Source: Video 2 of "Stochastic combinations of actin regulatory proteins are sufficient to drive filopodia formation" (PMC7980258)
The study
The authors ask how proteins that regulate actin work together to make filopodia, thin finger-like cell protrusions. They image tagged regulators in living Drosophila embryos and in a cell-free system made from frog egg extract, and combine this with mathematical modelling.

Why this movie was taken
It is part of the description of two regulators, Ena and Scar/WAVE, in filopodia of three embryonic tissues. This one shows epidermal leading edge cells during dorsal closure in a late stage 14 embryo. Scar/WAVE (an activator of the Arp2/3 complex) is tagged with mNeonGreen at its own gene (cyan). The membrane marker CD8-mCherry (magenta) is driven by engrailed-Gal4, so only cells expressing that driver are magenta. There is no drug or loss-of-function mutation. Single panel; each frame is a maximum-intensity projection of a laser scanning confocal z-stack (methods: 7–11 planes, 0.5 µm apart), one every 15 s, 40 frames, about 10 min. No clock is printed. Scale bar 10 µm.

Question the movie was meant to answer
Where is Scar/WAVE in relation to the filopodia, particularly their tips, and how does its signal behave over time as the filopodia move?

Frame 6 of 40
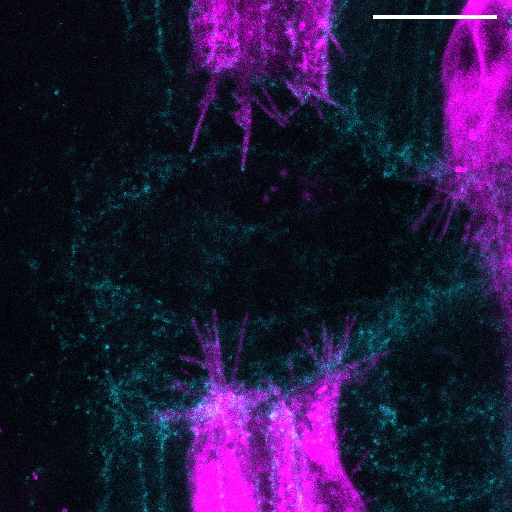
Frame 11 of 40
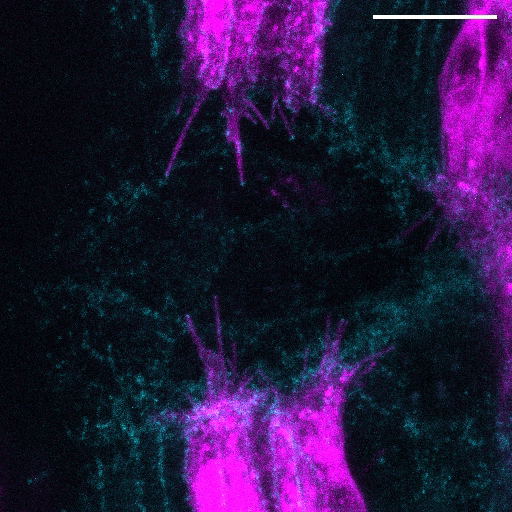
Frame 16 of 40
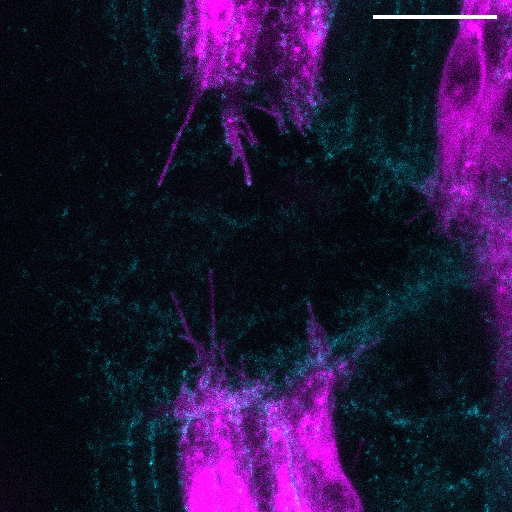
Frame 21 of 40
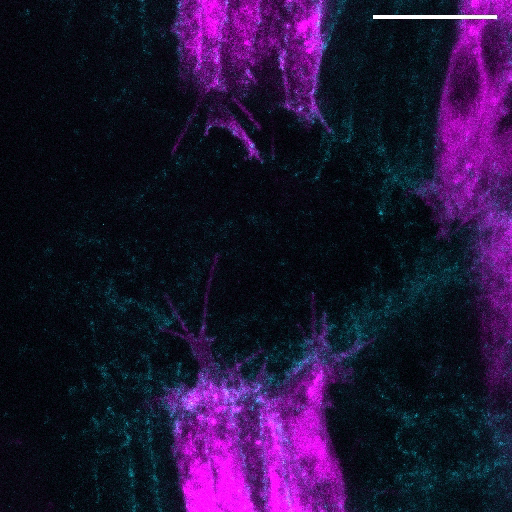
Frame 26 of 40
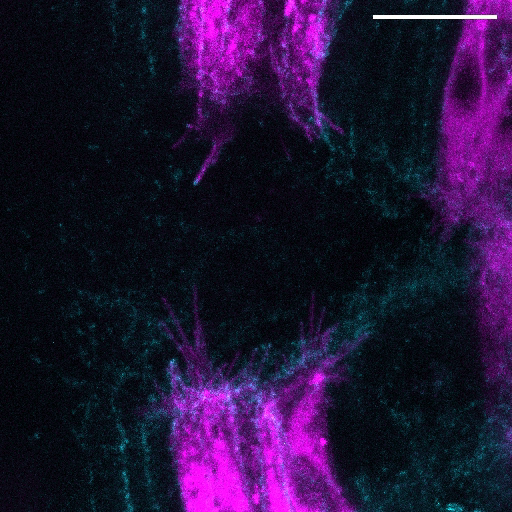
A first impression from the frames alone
The protrusion with the most persistent tip Scar is the one that branches, swings and broadens along its length, while Scar-poor filopodia stay straight. Seen: the upper central protrusion carries the most durable tip Scar (clear around frames 6-16, 22-23, 25-28). It is also the one that grows side branches, swings sideways by micrometres and turns into a blade (about frames 17-23 and 34-38). Lower-stripe filopodia that grow several micrometres with little tip Scar (frames 14-16, 31-34, 36-38) keep thin, straight shafts, although their bases form webs. Inference: tip Scar may mark a protrusion liable to branch or turn lamellar through Arp2/3 rather than one about to lengthen. This would explain why tip Scar fails to predict elongation. It rests on essentially one protrusion.

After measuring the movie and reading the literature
Actin activator on one restless finger, not predictive
In one fly embryo, one of eight tracked cell fingers had by far the strongest, longest-lasting spot of the actin regulator Scar at its tip and also swung a lot, but in the other seven a tip spot did not foretell widening or swinging, so this is a single suggestive case and not a rule.

Epidermal cells at the leading edge of the closing fly embryo put out filopodia, thin actin-filled fingers. Scar switches on Arp2/3, which builds branched actin, the kind found in flat sheets. The first reader saw that the finger with the most lasting tip Scar is the one that branches, swings and broadens, and suggested that tip Scar marks a finger about to become a sheet.

First, what could not be tested: there is no second Scar movie of this tissue, no actin or Arp2/3 marker and no inhibition, so cause is open. What could be tested came out against prediction in the other seven fingers.

The description of the one finger is largely right. Its tip Scar beats a same-place, other-time control in 39 of 40 frames and is well above the other seven, also after correction for bleaching and membrane brightness. It swings, and twice widens from about 0.6 to over 0.8 µm on average.

The contrast is less tidy. Side spurs are there from frame 1. Four of the other seven fingers also exceed 1 µm in width at some time, mostly near webs at the base, and mean tip Scar does not follow median width across the eight. Three fingers with some tip Scar stayed below 0.82 µm for ten frames afterwards. A broad web at the lower-left base holds little Scar, although focus may contribute.

Within fingers, tip Scar is lower when the shaft is wide (rho -0.29). In the central finger, tip Scar does come 8-10 frames before swinging, beyond all 38 circular shifts and in both overlapping halves, but its link to later width fails the same test (p 0.49). This is two bursts in one protrusion, and without it no delayed relation remains. Shaft Scar, unlike tip Scar, does rise with width in two fingers clearly and one weakly, and falls in another, so Scar may accompany broadening without announcing it.

In the tracheal Scar movie automated tips show no positive relation (weak); a Scar-rich node sits at one filopodial branch point. In the Ena movie one blade has an Ena-lined front, so a marked front is not special to Scar.

The paper plots tip Scar against length; the passages read do not discuss shape. Arp2/3 patches that bend and divide filopodia and WAVE in dendrite swellings are in print.

Verdict: a real single example of a known kind, in 1 of 8 protrusions. The predictive claim is not supported.

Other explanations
1. The reader's: tip Scar marks a protrusion about to branch or turn lamellar through Arp2/3 (about 10%). For: in 1 of 8, Scar peaks (frames 13-16, 25-28) come before swinging. Against: 0 of the other 7 pooled gives a delayed relation; branches predate the peaks; Arp2/3 never imaged.
2. Redistribution: Scar leaves the tip and spreads along the edges when a rod becomes a blade (about 15%). For: tip Scar falls and shaft Scar doubles in frames 17-24; shaft Scar follows width in C. Against: small rise in the second blade (148); per-membrane ratio does not follow width; shaft and tip Scar in C only weakly opposed (rho -0.25, p 0.11). A blunt tip also spreads the same signal.
3. Imaging alone: focus, bleaching, membrane brightness (about 5%). Mean green falls about 33% and lower filopodia dim, which favours C, but C still leads after bleach correction (73 vs 16-40) and per membrane.
4. Mechanical: C is swept or rotated by the tissue beneath, and a turning flat blade looks wide or narrow in projection (about 5%). Not excluded; no z data.

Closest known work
Nearest, PMC2639383 (opened, passages): Arp2/3 puncta in fibroblast filopodia are proposed as regions of lamellipodial activity that affect filopodial morphology and movement; with dominant-negative Rac1 filopodia were straight, 0% angled and 0% divided. Same: a branched-actin patch in a filopodium linked to bending and dividing. Differs: Arp2/3 not Scar, cultured cells, puncta along the shaft. Left as new: endogenous Scar at a tip, timed against swinging, in one protrusion of a living embryo.
PMC8290545 (opened, passages): WAVE complex is needed for dendrite swellings that give rise to filopodia and branches in C. elegans. Differs: neurons, mutants, no tip-Scar time course.
PMC3992947 (opened, passages): Ena gives dynamic fan-like protrusions, Dia long stable filopodia, including the fly leading edge. Differs: not Scar.
PMC4165403 (opened, passages): Ena and WAVE complex bind through Abi and shape fly macrophage protrusions. Differs: no filopodial tip Scar.
PMC5651867 (abstract only): Arp2/3 at a filopodial tip before extension in a new direction.
PMC10411975 (abstract only): WAVE complex recruited to dendrite branching sites.

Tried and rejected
Automated skeleton end-points in V2, V4 and V1 (481, 718, 1,053 tips): tip signal vs width rho -0.05 (n.s.), -0.08 and -0.12; vs branching -0.18, -0.17 and 0.05. Little weight: C was found in only 11 of 40 frames, and the branch score is saturated (about 90% of tips count as branched). Tip Scar vs elongation pooled within filopodia (rho 0.40) fell to 0.19 (p 0.04) or 0.17 (p 0.08) after detrending and 0.13 (p 0.33) without C. The pooled lag-8 width relation (0.26-0.28, p 0.05-0.008) and the lag-10 sideways relation with a quadratic trend removed (0.28, p 0.04) vanish or lose significance without C (linear trend). At lag 2, C's tip Scar vs width is negative (-0.48). The disc-area measure failed for lower filopodia, and for them was dropped. V6 and V8 were viewed only, not measured.

